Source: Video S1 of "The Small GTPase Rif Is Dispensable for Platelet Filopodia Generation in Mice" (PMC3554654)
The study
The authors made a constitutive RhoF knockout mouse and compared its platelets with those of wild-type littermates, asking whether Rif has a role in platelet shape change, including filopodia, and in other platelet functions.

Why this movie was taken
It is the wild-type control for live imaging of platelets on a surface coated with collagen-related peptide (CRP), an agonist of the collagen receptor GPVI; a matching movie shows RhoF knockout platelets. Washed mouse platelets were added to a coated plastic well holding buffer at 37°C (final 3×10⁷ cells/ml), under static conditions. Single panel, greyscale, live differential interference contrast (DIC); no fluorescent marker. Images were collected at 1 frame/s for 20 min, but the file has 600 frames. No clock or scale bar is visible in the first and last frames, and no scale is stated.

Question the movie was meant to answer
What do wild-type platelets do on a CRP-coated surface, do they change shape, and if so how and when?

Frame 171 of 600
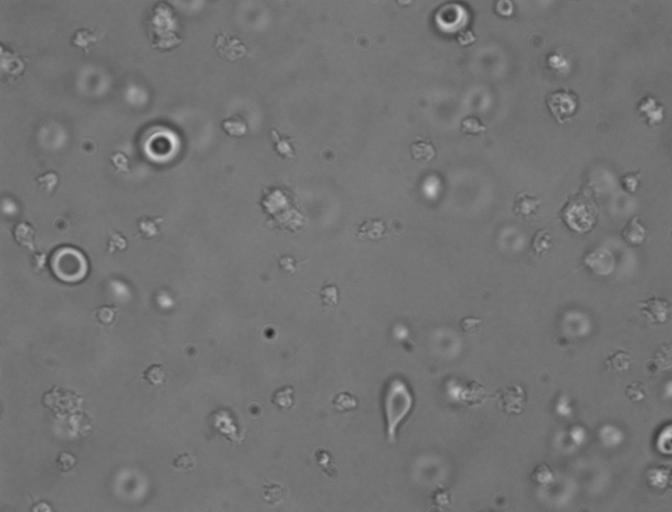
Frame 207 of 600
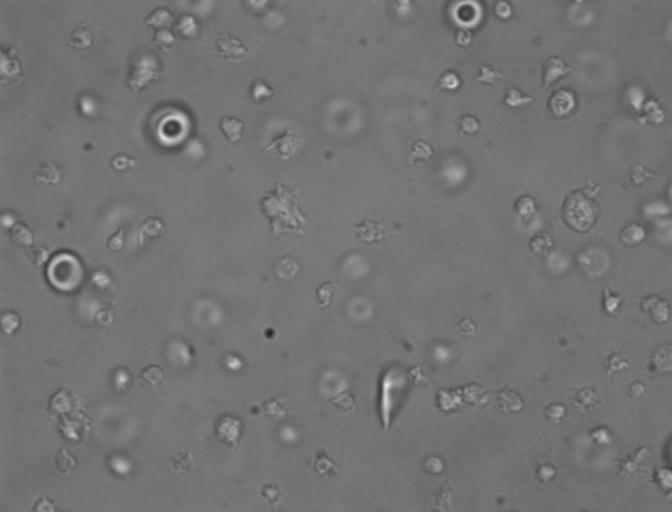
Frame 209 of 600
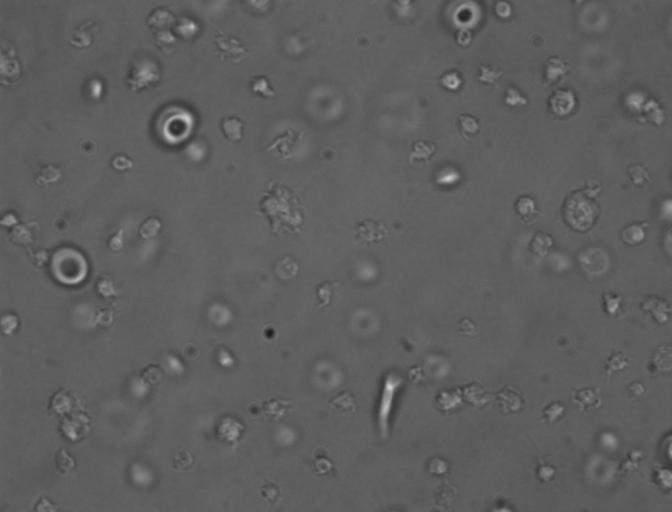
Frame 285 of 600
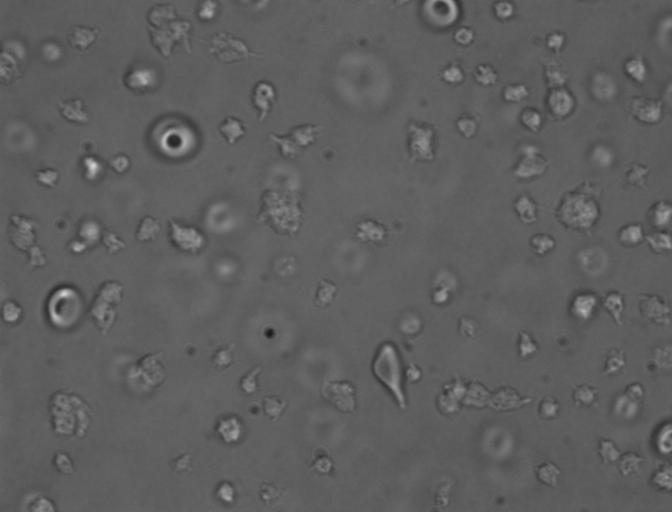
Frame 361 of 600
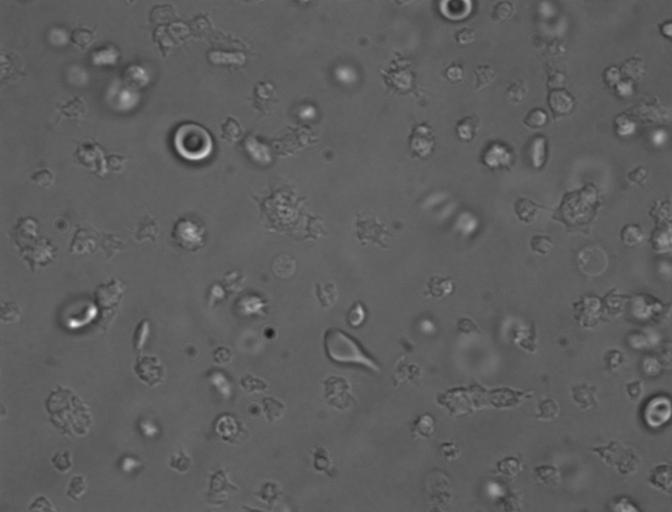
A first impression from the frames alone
Two platelets swell into smooth, round, pale discs with still rims while their neighbours stay spiky. Seen: the first bulges from one side from about frame 130 and is round by about 181, with granular material held to one side. The second goes from small and tailed to a smooth, granule-speckled disc within about ten frames (179-190). Both then keep still, ruffle-free rims for more than 200 frames, and the first fades late. Known: collagen/GPVI-stimulated platelets can balloon and become procoagulant. Inference: a minority is switching to ballooning on CRP alone, with no thrombin added, which would make this a split fate that a filopodia count would miss. A flat, fully spread lamella is the main alternative.

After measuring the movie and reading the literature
One clear platelet balloon on collagen peptide
In the wild-type movie two spiky platelets turned into smooth, pale discs that stopped moving; one looks like the platelet "ballooning" already known on collagen and the other is uncertain, two cells in the knockout movie changed in a similar way, and nothing in these movies tests whether such cells swell in volume or promote clotting.

The tests that would prove ballooning (cell height) or a procoagulant switch (annexin V, calcium, mitochondrial potential) cannot be run on this single-plane, marker-free movie. What follows is shape and movement only.

On collagen-related peptide most wild-type platelets put out filopodia, then ruffle and slowly spread. Two named cells do something different. Until about frame 128, disc 1 is an ordinary adherent cell with a bright body, a wing-like sheet and a filopodium. The wing then rounds into a smooth sac, whose radius grows from about 7.5 to 14.5 pixels by frame 200 while most granular material stays at one edge and the filopodium disappears. Disc 2 is smaller. It loses its filopodium at frame 178 and is a smooth, speckled disc by about 190.

Both then stop moving. Over 40 frames their texture correlates 0.91 and 0.92 with itself, against 0.30-0.78 in fourteen neighbours. At a shorter lag the same two cells scored 0.63 and 0.70 before the change and above 0.9 after. Kymographs show still rims for more than 200 frames. The focus and brightness jumps fall at other times.

Some measurements went against the first reading. Integrated contrast does not show lasting dilution, and for disc 2 it returns to its starting value. Disc 1 fades incompletely, with a faint ring at frame 595. In the knockout movie two cells change shape clearly, but the stillness score there overlaps with neighbours. Discs per adherent cell were not counted, and the fibrinogen and VWF movies cannot serve as negatives because smooth discs are common there.

Membrane ballooning is the best explanation for one of the two wild-type cells; the other could equally be a flat spread or dying cell. The procoagulant part is untested. The buffer lists magnesium but no calcium, whereas a paper I opened calls extracellular calcium essential for primary ballooning. Carry-over, release, an incomplete recipe or simple swelling of a dying cell could explain this.

The source paper describes filopodia, lamellipodia and ruffles, and its Fig. 3 sorts fixed phalloidin-stained cells without a balloon class. Ballooning of mouse platelets on collagen is established. This is a new case of a known kind; only the setting, peptide alone without thrombin or listed calcium, is left as new. A cheap test is annexin V with calcium or EGTA plus a focus series.

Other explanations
1) Passive swelling or lysis of a damaged platelet. For: motion stops, low contrast, late fading, no listed calcium. Against: orderly outgrowth over tens of frames and a ring that persists for hundreds. About 18% for D1, 27% for D2. It overlaps with ballooning and brightfield cannot separate them.
2) Flat, fully spread lamella; Fig. 3E "s" shows a smooth round phalloidin ring. For: round outline; D2 looks thin and speckled; height was never measured. Against for D1: eccentric granules, no edge ruffling, and a sheet that rounded up before the disc grew. About 5% for D1, 26% for D2.
3) A floating platelet settling on top, or a focus change. Against: the same cells are followed continuously, and the focus jumps miss the onsets. Under 2%.
4) RhoF effect: not testable; one movie per genotype on CRP and too few events. Similar shape changes occur in both.

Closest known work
Nearest: PMC6012506 (opened by passages). Mouse platelets adhering to fibrillar collagen balloon and procoagulant-spread in live imaging; ballooning is AQP1-independent. Same: mouse, collagen-receptor surface, live balloon shape. Differs: fibrillar collagen rather than the GPVI peptide, 1 mM CaCl2 in its calcium-imaging experiments, fluorescent imaging.
PMC5459805 (opened by passages): human platelets balloon on collagen, with time courses with and without added thrombin; extracellular calcium called essential. Its reference list includes a 1997 Blood paper on collagen-induced blebs and PS in adherent platelets, and Agbani 2015 Circulation (neither opened). Differs: human, collagen, calcium present.
Seen only as search results, not opened: PMC7472438, PMC8608364, PMC7062866, PMC5780418, PMC3865301.
What is left as new: at most the setting, GPVI peptide alone with no added thrombin and no listed calcium, in one wild-type and one knockout movie.

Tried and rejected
Circle fitting over all frames locked on to granules or another contour at several frames; only consistent frames used. Dark-speck drift tracking failed. Lag-difference rim activity was lower for the discs (1.5-1.6 against 3.2-4.0), but the empty-field controls scored as high or higher (medians 4.4-5.3, passing cells) and the measure scales with contrast; replaced by correlation. Integrated contrast as a dilution test was inconclusive for D1 and against lasting paling for D2. The S2 stillness score does not separate balloons from neighbours. S2 candidates (507,407), (75,385) and (245,70) were late or out-of-focus arrivals; (213,328), (650,270) and (490,60) were not clear balloons. Discs per adherent cell were not counted in either genotype. A search for CRP-surface ballooning in mouse platelets found no direct match.

